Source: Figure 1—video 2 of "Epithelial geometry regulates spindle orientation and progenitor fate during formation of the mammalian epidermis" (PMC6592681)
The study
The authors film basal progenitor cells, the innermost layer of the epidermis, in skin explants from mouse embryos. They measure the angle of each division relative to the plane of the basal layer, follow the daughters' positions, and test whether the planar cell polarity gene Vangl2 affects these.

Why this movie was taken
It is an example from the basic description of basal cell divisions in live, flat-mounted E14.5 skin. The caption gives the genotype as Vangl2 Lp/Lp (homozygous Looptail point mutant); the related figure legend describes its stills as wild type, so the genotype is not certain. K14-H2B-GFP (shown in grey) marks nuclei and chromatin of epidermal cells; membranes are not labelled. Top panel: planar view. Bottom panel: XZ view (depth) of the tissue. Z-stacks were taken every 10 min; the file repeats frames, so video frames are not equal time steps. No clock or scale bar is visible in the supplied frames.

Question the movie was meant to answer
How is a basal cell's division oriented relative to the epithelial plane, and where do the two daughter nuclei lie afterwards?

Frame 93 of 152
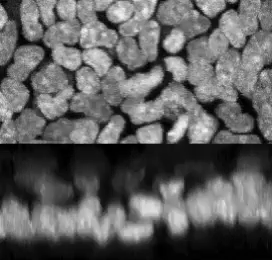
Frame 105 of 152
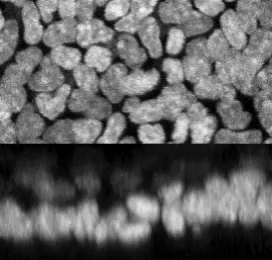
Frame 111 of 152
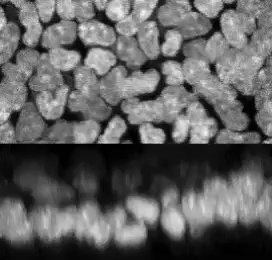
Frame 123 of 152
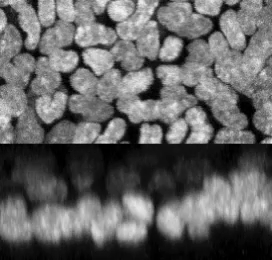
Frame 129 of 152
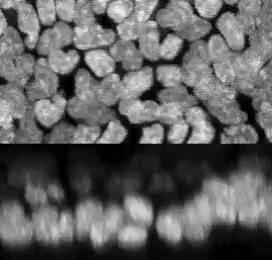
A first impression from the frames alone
The upper daughter nucleus turns from a lid over its sister into a steep column reaching down beside her, while its top stays at the same height. Seen: the upper nucleus is a tilted block or oval at 93-115, steepens at 119-129, and by 136-149 is a curved column whose low end merges with one side of the lower nucleus. Its top stays just beneath the faint suprabasal nuclei. Known: upper daughters of perpendicular divisions in embryonic skin explants can return to the basal layer. Inference: this may be an early step of reinsertion, with the nucleus threading into a gap beside its sister instead of falling as a unit. If so, a steep division would not by itself make a suprabasal cell. Crowding could reshape the nucleus in the same way, and the two nuclear borders are no longer resolved.

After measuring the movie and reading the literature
Upper daughter nucleus tilts upright above its sister
In the one steep skin-cell division visible in depth, the upper daughter nucleus narrows and tilts upright over about an hour and its low end blurs into one side of its sister, but the movie cannot show whether it is moving back down into the basal layer.

In this explant a basal cell divides steeply, and the reader noticed that the upper daughter nucleus later turns from a flat lid into a steep column reaching down beside its sister. The idea that it is returning to the basal layer needs three tests that cannot be run here: which nucleus owns the low column in 3D, whether the cell touches the basement membrane, and where it goes next. Everything below rests on one division in one movie; none of the three other movies has a depth view.

The turn is real in the depth view. Two segmentations agree that tilt rises from roughly 20 to 55-60 degrees over about 90 minutes, while the section narrows by about a quarter. The top of the nucleus and the tissue floor hold still.

The merging is real too. Along the sister's outer right margin a border is visible at 15 of 18 time points after division, and is lost or nearly lost at the last three. The column itself is not secured as part of the upper nucleus. The border moved down only about 5 pixels, and a lobe on that side of the sister was already there when the nuclei were separate.

The pair's geometry gives mixed evidence. The vertical gap between centres shrinks from 29 to 17-20 pixels and the lower tip drops about 7 pixels, as settling would predict. The sideways overhang does not grow, and the pair axis, after a dip, ends where it began, near 70 degrees. A neighbouring nucleus, the only one measured, also changes tilt strongly, in the opposite direction, so such changes need not mean reinsertion.

The view is imperfect. The nucleus turns in the planar panel, the tissue drifts and the best-matching depth section shifts. A rigid model shows planar rotation alone does not produce the tilt, but off-centre cuts were not modelled.

My reading is an ordinary change of nuclear tilt and shape in a packed row, with the daughters still stacked, at a little over even odds. Crowding as a cause is untested. Reinsertion remains possible at about one in five.

The source paper already reports that 6-11 percent of perpendicular divisions end with both daughters basal, so the wider point is not new. The figures I viewed show no nuclear shape after telophase. The nearest published behaviour, telophase correction, is faster and changes the pair axis. What is left is one late nuclear tilt, of low interest without the raw stacks.

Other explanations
1. Early reinsertion, the nucleus threading down beside its sister (about 20%). For: smaller vertical gap and lower tip; lost border at 138-150. Against: no increase in sideways offset or overhang and no net fall in pair axis; the last visible border is still around row 225-227, well above the floor.

2. Mostly a section effect: the XZ cut moves through an irregular nucleus (about 20%). For: the planar outline turns from 2-11 deg at 102-120 to 39-46 at 138-150; planar drift about 6 px in y; best-matching row moves from about 77 to about 86 between 126 and 132. Against: a rigid ellipsoid turned about the vertical narrows but barely changes tilt, and the row shift does not coincide with the tilt steps at 114-120 and 132-138. An off-centre cut was not modelled.

3. Start of suprabasal exit (about 5%). Against: the top does not rise in frames 96-150.

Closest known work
PMC6959978 (opened, passages) is nearest: telophase correction in E16.5 explants. Oblique divisions turn planar or perpendicular within an hour, and apical daughters keeping a basal endfoot turn planar. Same: repositioning of the upper daughter. Differs: it starts within minutes, the pair axis changes, and membranes show contact. What is left as new here is only one nucleus tilting about 75-170 min after telophase with no net change of pair axis.

PMC6592681 (source, opened): how often steep divisions end with both daughters basal, not nuclear shape or route.

PMC10115442 (opened, passages): says daughters might reintegrate into the basal layer, and that long-term following in explants was difficult.

PMC8163813 (opened, passages): division angles and delamination; nothing on nuclear tilt in the passages read.

PMC12324399 and PMC7538155 (openings only, not opened): basal reinsertion in intestinal organoids; nuclear crowding in zebrafish retina.

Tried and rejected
My earlier claim that a brightness dip separates the nuclei at every time: rejected by the full test, the outer border is lost at 138-150. Loose contours leak into neighbours, and the lower nucleus leaks at 96-114 in a check, so pair geometry uses the 0.85 contour; in a check even a 0.85 contour seeded on the sister merges with the upper nucleus at 144 and 150. First drift script failed, redone. XZ as a maximum projection: weak match (r -0.01 to 0.68) against 0.53-0.81 for single planar rows. Rigid in-plane rotation as the whole cause: rejected by the model. The movie's second division: its upper daughter leaves the XZ section by about 123, so no repeat. Searches showed no matching description in the openings returned.

